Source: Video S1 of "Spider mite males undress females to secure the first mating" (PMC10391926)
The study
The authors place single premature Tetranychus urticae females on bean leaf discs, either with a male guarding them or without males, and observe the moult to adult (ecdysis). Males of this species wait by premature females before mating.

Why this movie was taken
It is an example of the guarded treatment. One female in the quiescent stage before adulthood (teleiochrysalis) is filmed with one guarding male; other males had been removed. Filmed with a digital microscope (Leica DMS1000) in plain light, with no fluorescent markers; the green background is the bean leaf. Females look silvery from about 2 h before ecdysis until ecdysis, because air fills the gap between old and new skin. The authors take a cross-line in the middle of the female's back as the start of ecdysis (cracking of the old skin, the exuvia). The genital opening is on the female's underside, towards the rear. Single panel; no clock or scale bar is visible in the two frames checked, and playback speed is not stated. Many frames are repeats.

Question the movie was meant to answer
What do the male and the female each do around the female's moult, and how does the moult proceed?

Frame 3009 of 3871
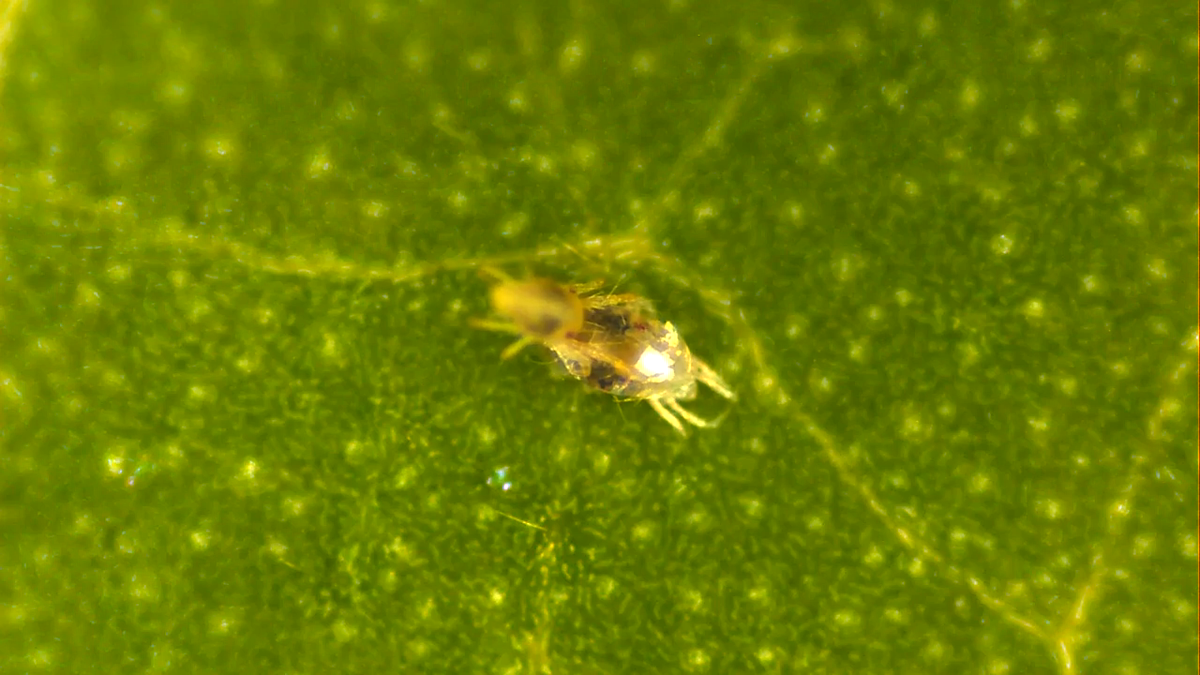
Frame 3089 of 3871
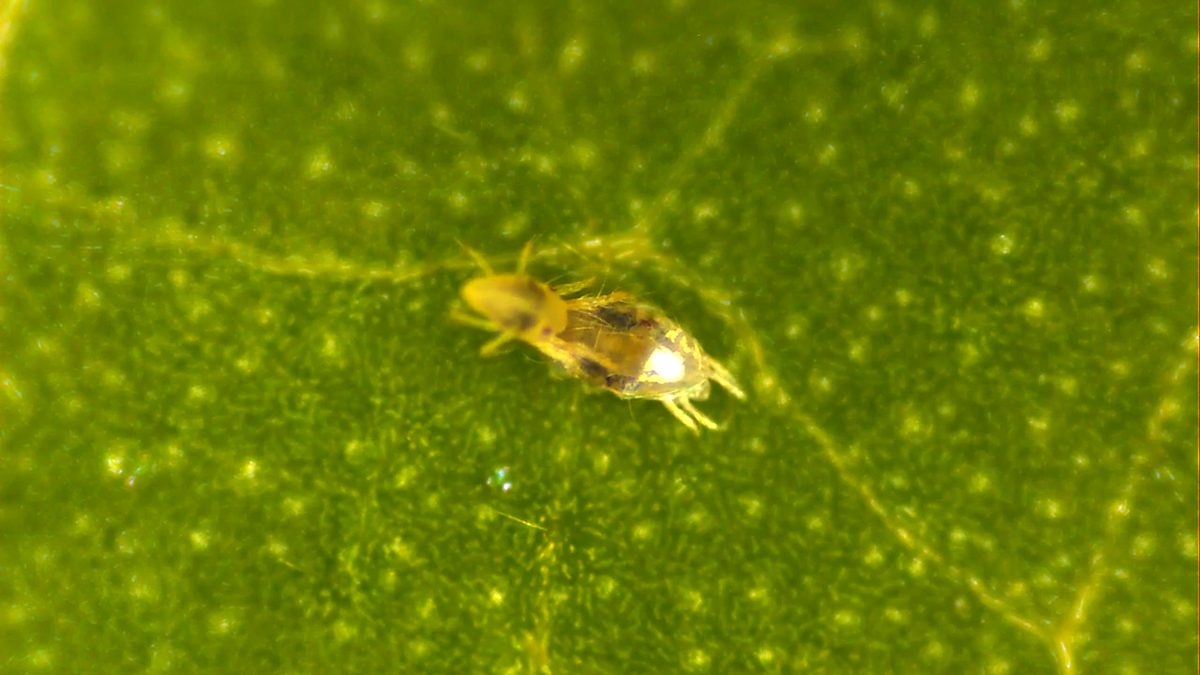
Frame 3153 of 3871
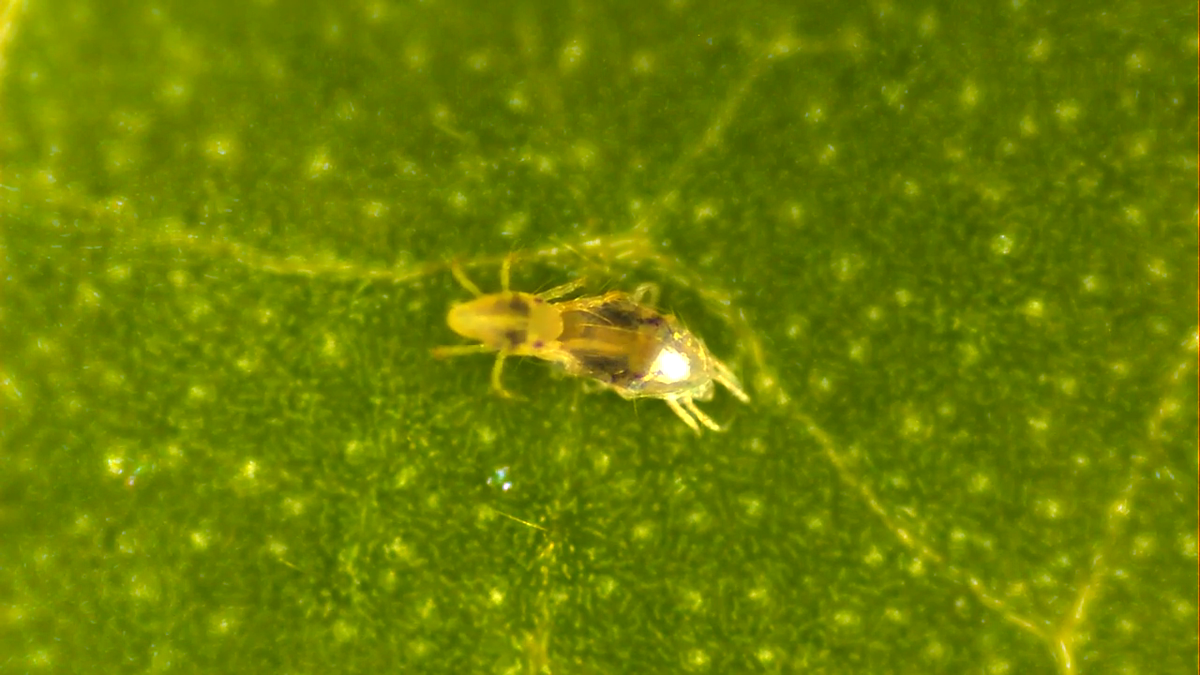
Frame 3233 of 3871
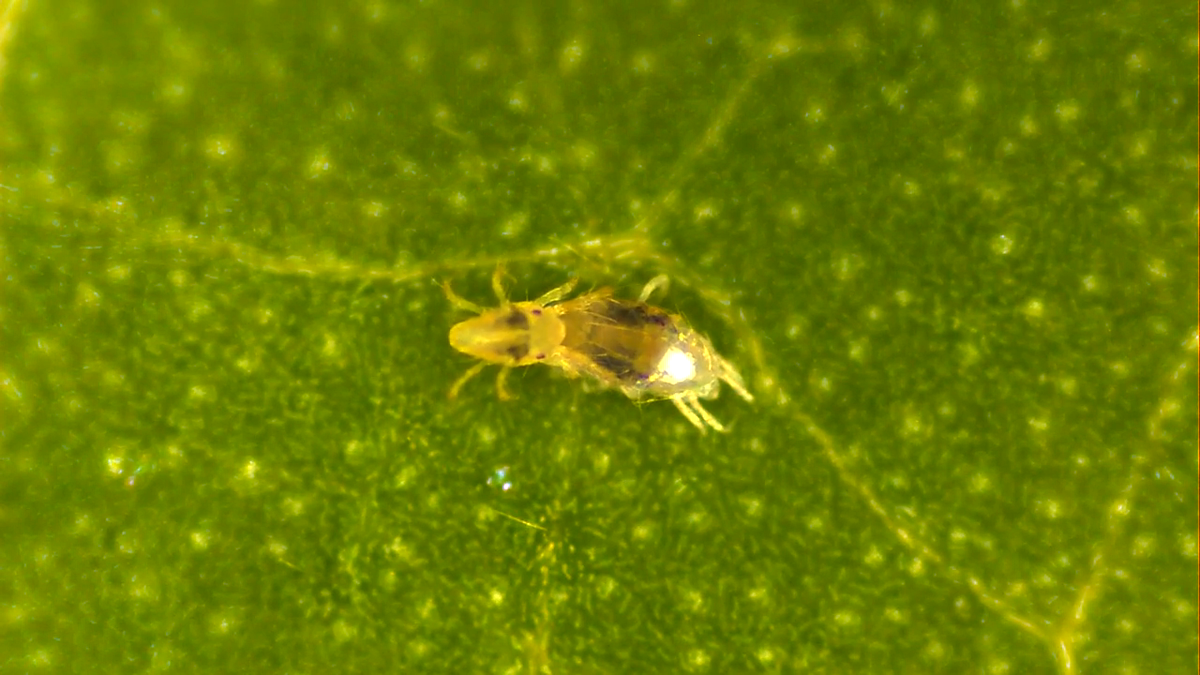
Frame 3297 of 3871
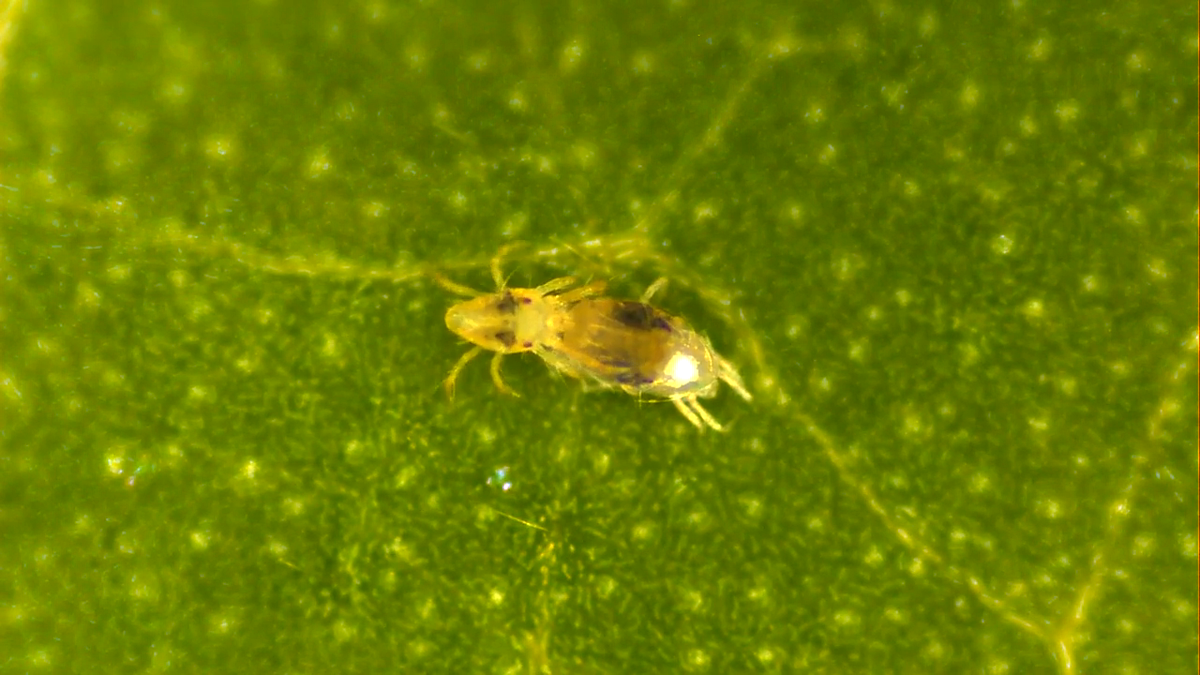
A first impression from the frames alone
The rear exuvia comes off in step with the male's retreat, which fits active stripping. Seen: the silvery rear skin bunches into a flap beside the male's head. It moves rearward as he backs up, leaving bare brown adult back between his head and the front skin. His hind legs re-plant as he goes, and pale material lies at his front end. Known: guarding males are reported to help females moult, and a male gains from early access to the first mating. Inference: he grips the rear skin and pulls it off rather than waiting for her. His mouthparts are not resolved, so her swelling or pushing could contribute.

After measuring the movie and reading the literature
Male mite pulls off the female's old skin
In one filmed moult, the rear half of a female spider mite's old skin slid backward as the guarding male backed away, as expected if he pulls it off, which is the main result the paper itself reports.

What could not be shown comes first. No test here can identify the gripping structure or measure force, and the test of who moves first did not favour the male: across 12 overlapping trackers the male-first lag was negative in 12, and in 4 the skin-first lag beat zero lag. One step is about one source image, so this is coarse, but it means that timing alone does not prove pulling.

The observation itself holds, in one event. The leaf is stationary. From frame 2871 to 3046 the male's eye moved 22 px rearward, the rear-skin margin 8 px, and the female's eye under 2 px. All 12 trackers of the skin went rearward, and 10 of 12 correlated with the male at zero lag beyond their shift null. The skin moves much less than his head, so it stretches or slips. The skin edge runs from her flank to his head, and pale material lies at his front end around frames 3291-3312.

Some details need correction. A bare brown band is visible from about frame 2164-2220, before the stated window. From about 3046 the female and her front skin also move forward, by roughly 20 px at 3298, so she is not passive. After 3088 the tracked patch abuts the male and is poor evidence.

By eye, the other guarded movie (1 of 1) shows white skin drawn out beside the male's forelegs and front end. In the unguarded movie (1 of 1) the front half comes off first; the female then moves forward and leaves a transparent rear sac standing in place. That control shows both that rear-first shedding is not what this lone female did and that a female can leave her rear skin unaided.

The source paper supplies the stronger evidence: every guarding male pulled off the rear half with the pedipalps, all but one guarded female shed the rear first, all unguarded females the front first, and guarded moults were shorter, 30 against 34 females. I therefore accept active stripping at about 85%, leaning on the paper for mechanism.

It is the paper's title result. The other opened papers describe guarding in this species without skin removal in the passages read, and cuticle biting by male widow spiders. What is left is a one-event measurement and an unquantified share for the female's forward movement. The finding is real and already reported.

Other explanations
1. The female drives the separation by swelling or moving forward and the male follows the edge (about 10% as sole cause; likely a contributor). For: skin-first lag; she and the front skin move forward after 3046; the lone female leaves her rear skin unaided by moving forward. Against: before 3046 her eye moved -1.6 px while the margin moved -8.1 px; the skin itself moves rearward relative to the leaf; lone females shed front-first.
2. The male's legs or body, not mouthparts, drag the skin (about 4% as sole cause). For: in S2 the white skin lies along a foreleg at 682-712. Against: the authors' direct observation of pedipalps.
3. Tracking artefact or male body mistaken for skin (about 1% for 2871-3053; a real concern after 3088). Against: no drift, overlay on the silvery margin, 12 of 12 trackers agree in direction.

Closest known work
PMC10391926 (opened): the source paper; same movie, behaviour and interpretation. Left over as new: only a frame-by-frame measurement in one event, and the female's forward shift, which the text does not mention.
PMC3742417 (passages opened): guarding T. urticae males filmed until the moult; the passages read describe mounting, fighting and sneaking, not skin removal.
PMC8074507 (passages opened): male widow spiders bite through the cuticle over a subadult female's genital area; similar early access, but by biting before the moult.
PMC4660273 (abstract only): male spiders mating with moulting females; no stripping in the abstract.

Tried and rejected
First kymograph line missed the animals and was redrawn. Stage drift rejected. Registration of the front skin fails after 3613 because the opening scene returns. A male-first lag was sought with 12 trackers and not found. The tracked margin after 3088 was set aside as unsafe. Two seed and patch choices did not exceed their null (560,348 with half-width 7; 566,355 with half-width 10). Searches for follow-up papers found none beyond the source.

